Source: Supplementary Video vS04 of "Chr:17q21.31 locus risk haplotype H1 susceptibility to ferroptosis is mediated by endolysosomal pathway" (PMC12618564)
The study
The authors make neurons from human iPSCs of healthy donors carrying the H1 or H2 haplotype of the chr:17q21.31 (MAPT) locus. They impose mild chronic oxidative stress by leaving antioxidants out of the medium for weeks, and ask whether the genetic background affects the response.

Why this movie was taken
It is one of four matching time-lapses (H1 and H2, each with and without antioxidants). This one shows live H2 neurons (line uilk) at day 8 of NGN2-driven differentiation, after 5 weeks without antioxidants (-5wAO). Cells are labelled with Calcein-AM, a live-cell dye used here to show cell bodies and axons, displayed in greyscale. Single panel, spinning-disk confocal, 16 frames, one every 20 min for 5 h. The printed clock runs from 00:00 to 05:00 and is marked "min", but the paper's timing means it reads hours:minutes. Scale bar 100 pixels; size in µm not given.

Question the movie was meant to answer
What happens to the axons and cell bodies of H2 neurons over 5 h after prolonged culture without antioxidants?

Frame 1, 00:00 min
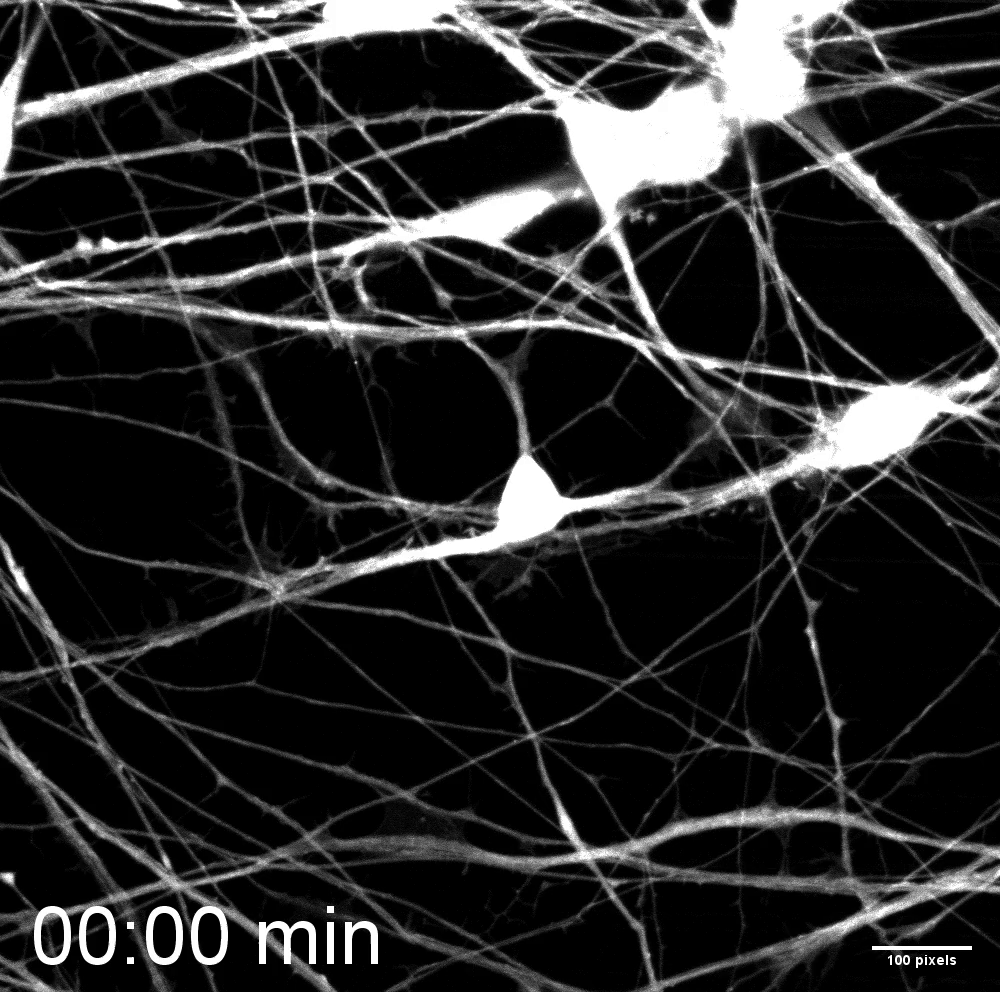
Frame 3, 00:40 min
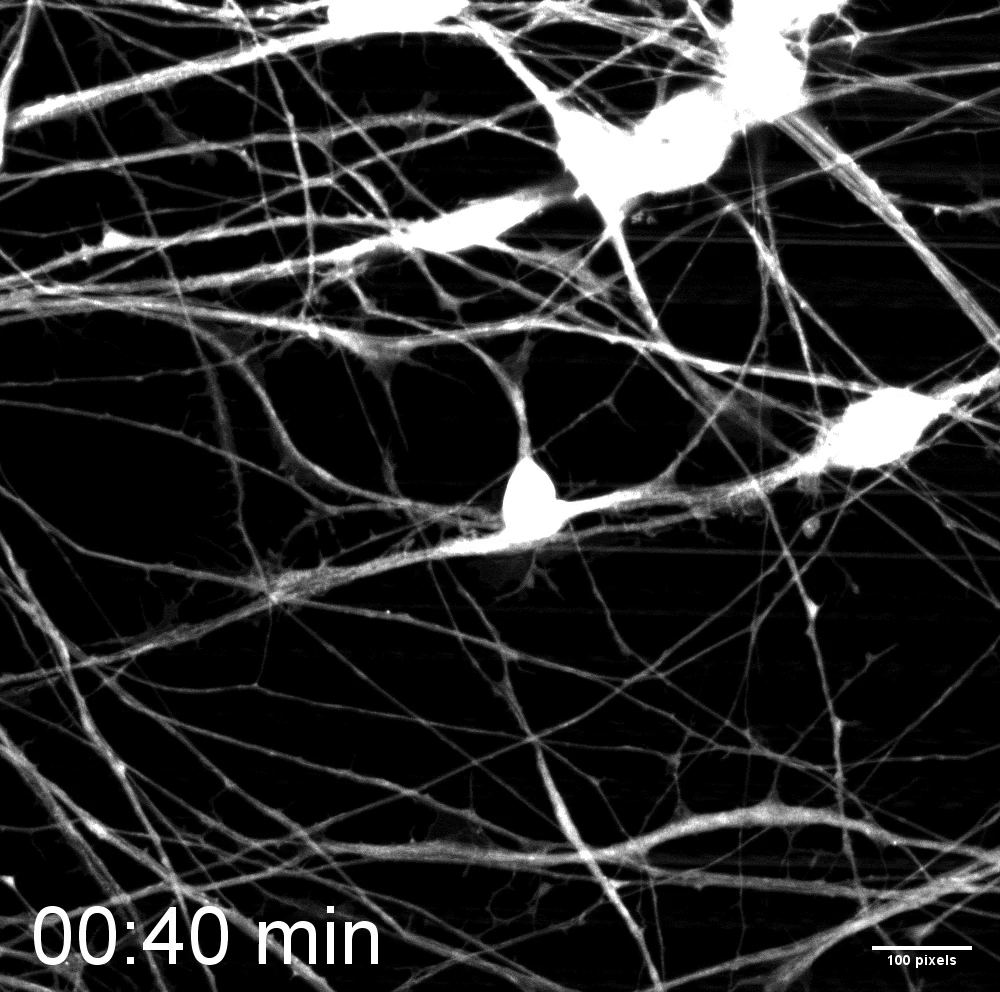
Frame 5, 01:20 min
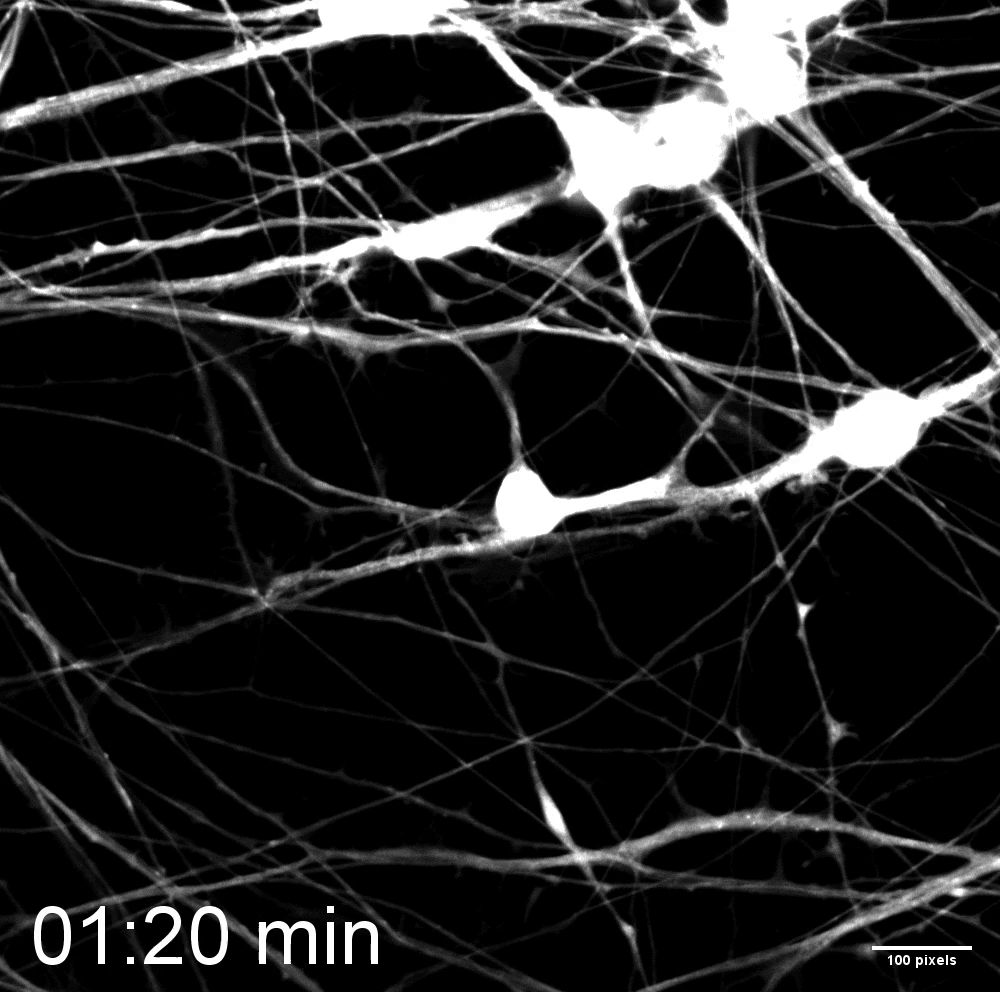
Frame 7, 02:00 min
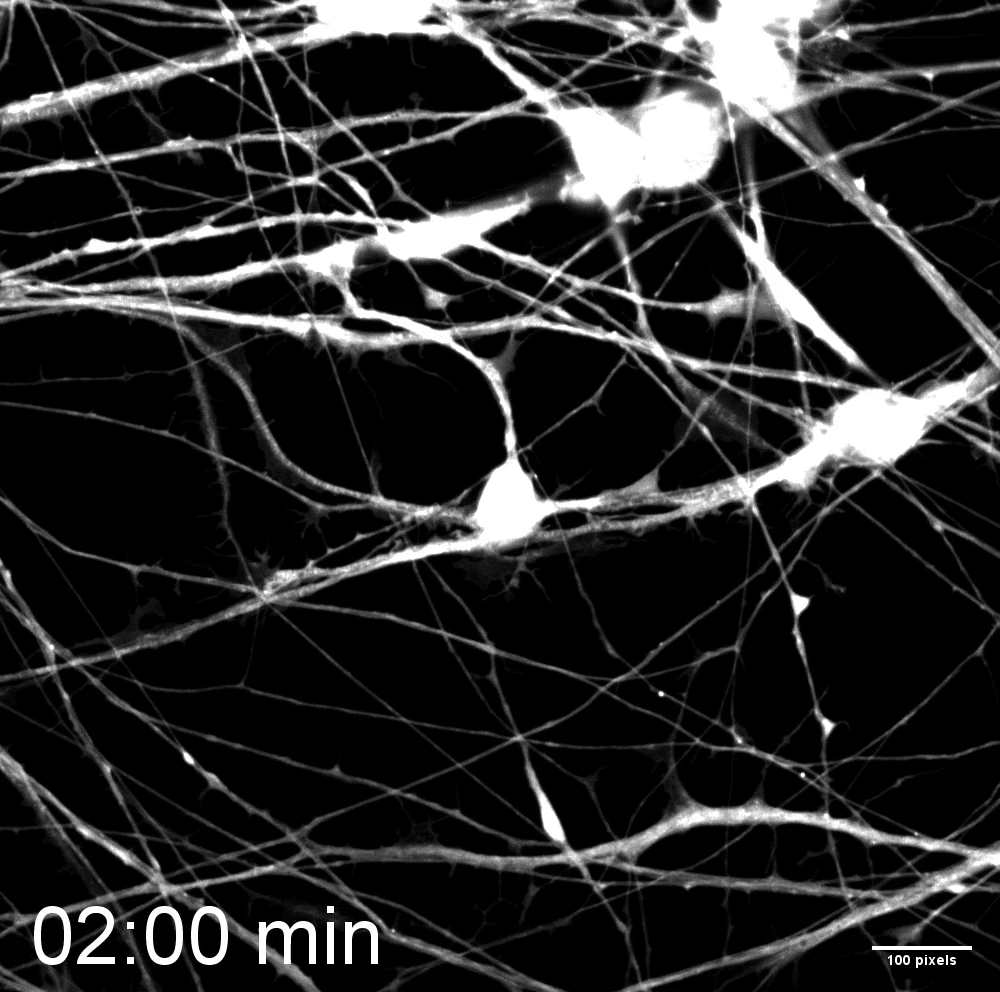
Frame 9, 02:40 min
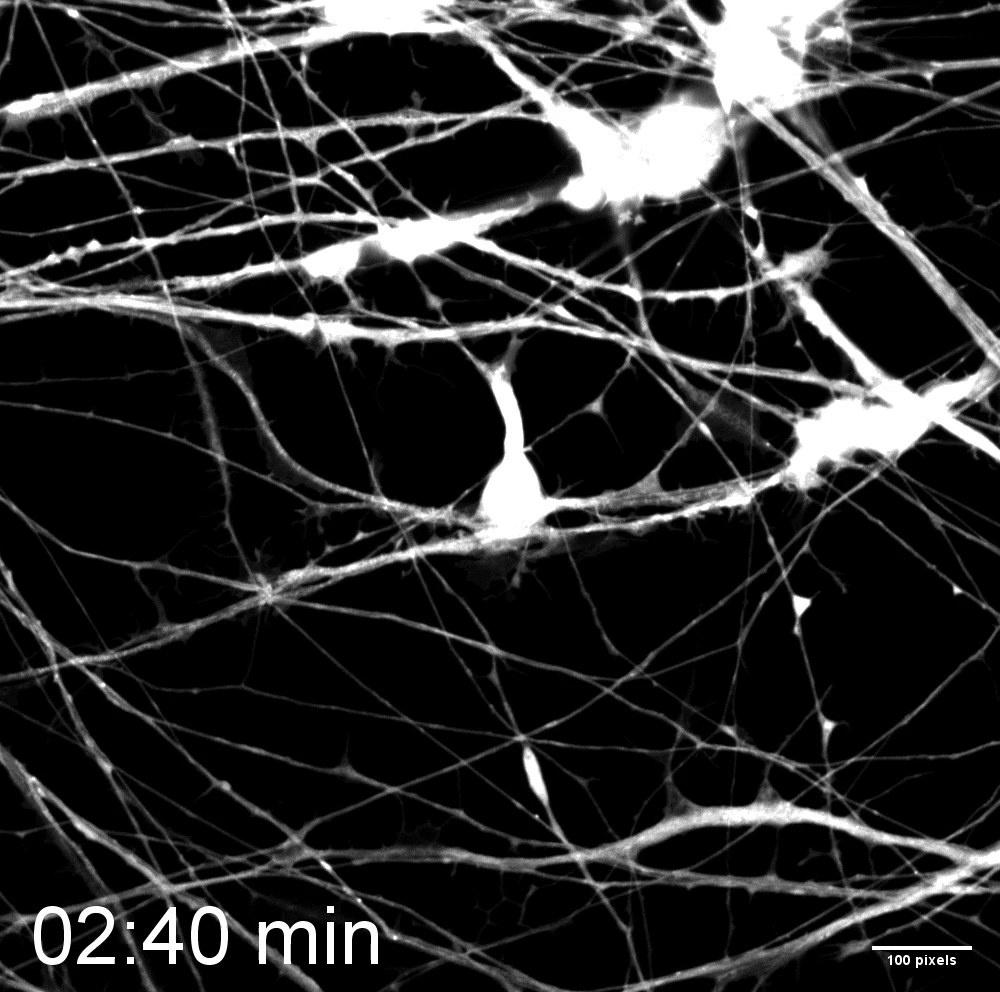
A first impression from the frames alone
The central neuron thickens its processes one after another, rarely two at once. Seen: the left process is thick at 00:00-00:20 and empties by 00:40-01:00. The right process becomes a thick trunk at 01:00-01:20 and thins by 02:00. The upward process is thick from 02:00 to 02:40. A thick stretch then lies at the left base at 03:00-03:20. The soma stays nearly in place. Inference: the neuron may share a limited volume, or a limited transport or contractile machinery, among competing processes. In other neurons, alternating process enlargement occurs before polarity is fixed. The notes treat these as separate reversals and do not test for an ordered or exclusive sequence. The upward bulge may have arrived from outside the cell, and the last left-hand thickening may be a passing body, so chance coincidence remains possible.

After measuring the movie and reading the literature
One neuron's branches swell at different times
In a single nerve cell the branches look thick at different times, but the swellings move in different directions and their timing is no more exclusive than shuffled timing, so turn-taking between branches is not shown, although one cell cannot rule it out.

This concerns one neuron with three processes over 13 usable frames. The tests that would settle the idea, many sparsely labelled neurons, faster frames and motor inhibitors, cannot be done with these movies. The one that could be done, an exclusion test, came out against the claim.

By eye the events are there. A bright left rod shortens over frames 1-4, the right process becomes a trunk peaking at frame 5, the upward process is thick at frames 8-9, and a compact body lies at the left base at frames 10-13. Display brightness changes about three-fold between frames, so thresholds were scaled. The right and upward peaks survive. The left process does thin, by about a third at equal brightness, but its complete disappearance at frames 4-5 is a display effect.

Turn-taking predicts that thick periods avoid each other. The correlations are negative, but 14-43% of time-shifted versions were at least as negative, across gain choices and thresholds. The same test caught ideal synthetic alternation in 97% of runs, so strict alternation should have shown; weaker competition could be missed. Left and up are thick together at frames 10-11. In favour of competition, right and up never overlap, and left thins while right fills.

The swellings are also not all one kind. In the upward process the excess moves towards the soma, its centre going from 123 to 57 pixels away over frames 6-11, most clearly at frames 7-9. The right swelling moves outward at frames 3-5. The late left body lies on the lower bundle, and similar bodies sit right of the soma in frames 14-16. That it belongs to another cell is my inference; one cytoplasmic dye cannot show ownership, contents or cause.

A similar spindle moves along another neurite in this field. In the antioxidant-fed H2 control one trunk widens from about 7 to 25 pixels and narrows again, overlapping with a second process of its cluster. So in 1 control movie a large swelling occurs without the stress.

The paper already reports transient elongated swellings here and attributes them to large cargo; it mentions no sequence (Fig. 1H is only the first frame; supplement). The nearest known result is one-at-a-time neurite extension in unpolarised neurons (PMC13538037), with shaft-widening actin waves that promote competition (PMC4805541). What would be new, turn-taking of shaft width in human neurons, is not demonstrated. The likeliest reading is ordinary moving swellings with partly coincidental timing.

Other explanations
1. Neurites take turns through soma-originated actin waves. For: outward right swelling; three peaks at different times; left thins as right fills. Against: inward upward swelling; left and up thick together at frames 10-11; no exclusion above chance (0 of the tests significant). No actin label, so untested directly. About 12%.
2. Fixed cytoplasmic volume shared between soma and processes. For: saturated soma area falls from 3360 to 3083 px at frames 4-5 as the right process fills. Against: the gain-corrected change is small (4530 to 4414 px) and area depends on gain and overlapping objects. About 8%.
3. Reversing migration with dilation of one leading process, then another. For: soma moves about 6 px right by frames 4-5, then about 14 px left by frame 7. Against: no lasting translocation; upward swelling inbound. About 10%.
4. Display gain alone. Explains the complete left disappearance at frames 4-5, not the right or up peaks. About 5%.

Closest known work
Nearest: PMC13538037 (opened by passages): only one neurite extends at a time in unpolarised hippocampal neurons and cortical slices, driven by soma-initiated actin waves entering a single neurite. Same: one neurite active at a time. Differs: tip growth and actin, not shaft width; DIV-1 neurons; n = 146 for the correlations.
PMC4805541 (opened by passages): soma-to-tip actin waves widen the shaft, seen with a cytoplasmic volume marker, and promote competition. Same: transient shaft widening, as on the right here. Differs: not inbound.
PMC5532600 (opened by passages): dilation in the leading process before nuclear movement. Differs: no translocation here.
Left as new: only shaft-width turn-taking in human NGN2 neurons at day 8, which is not demonstrated.
PMC5741660, PMC9635824: abstracts only.

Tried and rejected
Raw saturated width: not used as the main measure because of 3-fold display gain changes; on it right-up correlation was -0.61 with 2 of 15 shifts as low, left-right -0.43 with 3 of 15. Three gain choices and three thresholds compared. My first reading that the left thinning was largely a display effect was too strong and is withdrawn: equal-gain frames still show about one third loss. Frames 14-16 left out because scaled thresholds reach the ceiling. Soma area as volume: inconclusive. vS03 pair: a cell cluster, not a fair single-neuron test. Speeds in micrometres: pixel size unknown. Not possible here: many single neurons, sparse labels, 1-2 min frames, inhibitors.

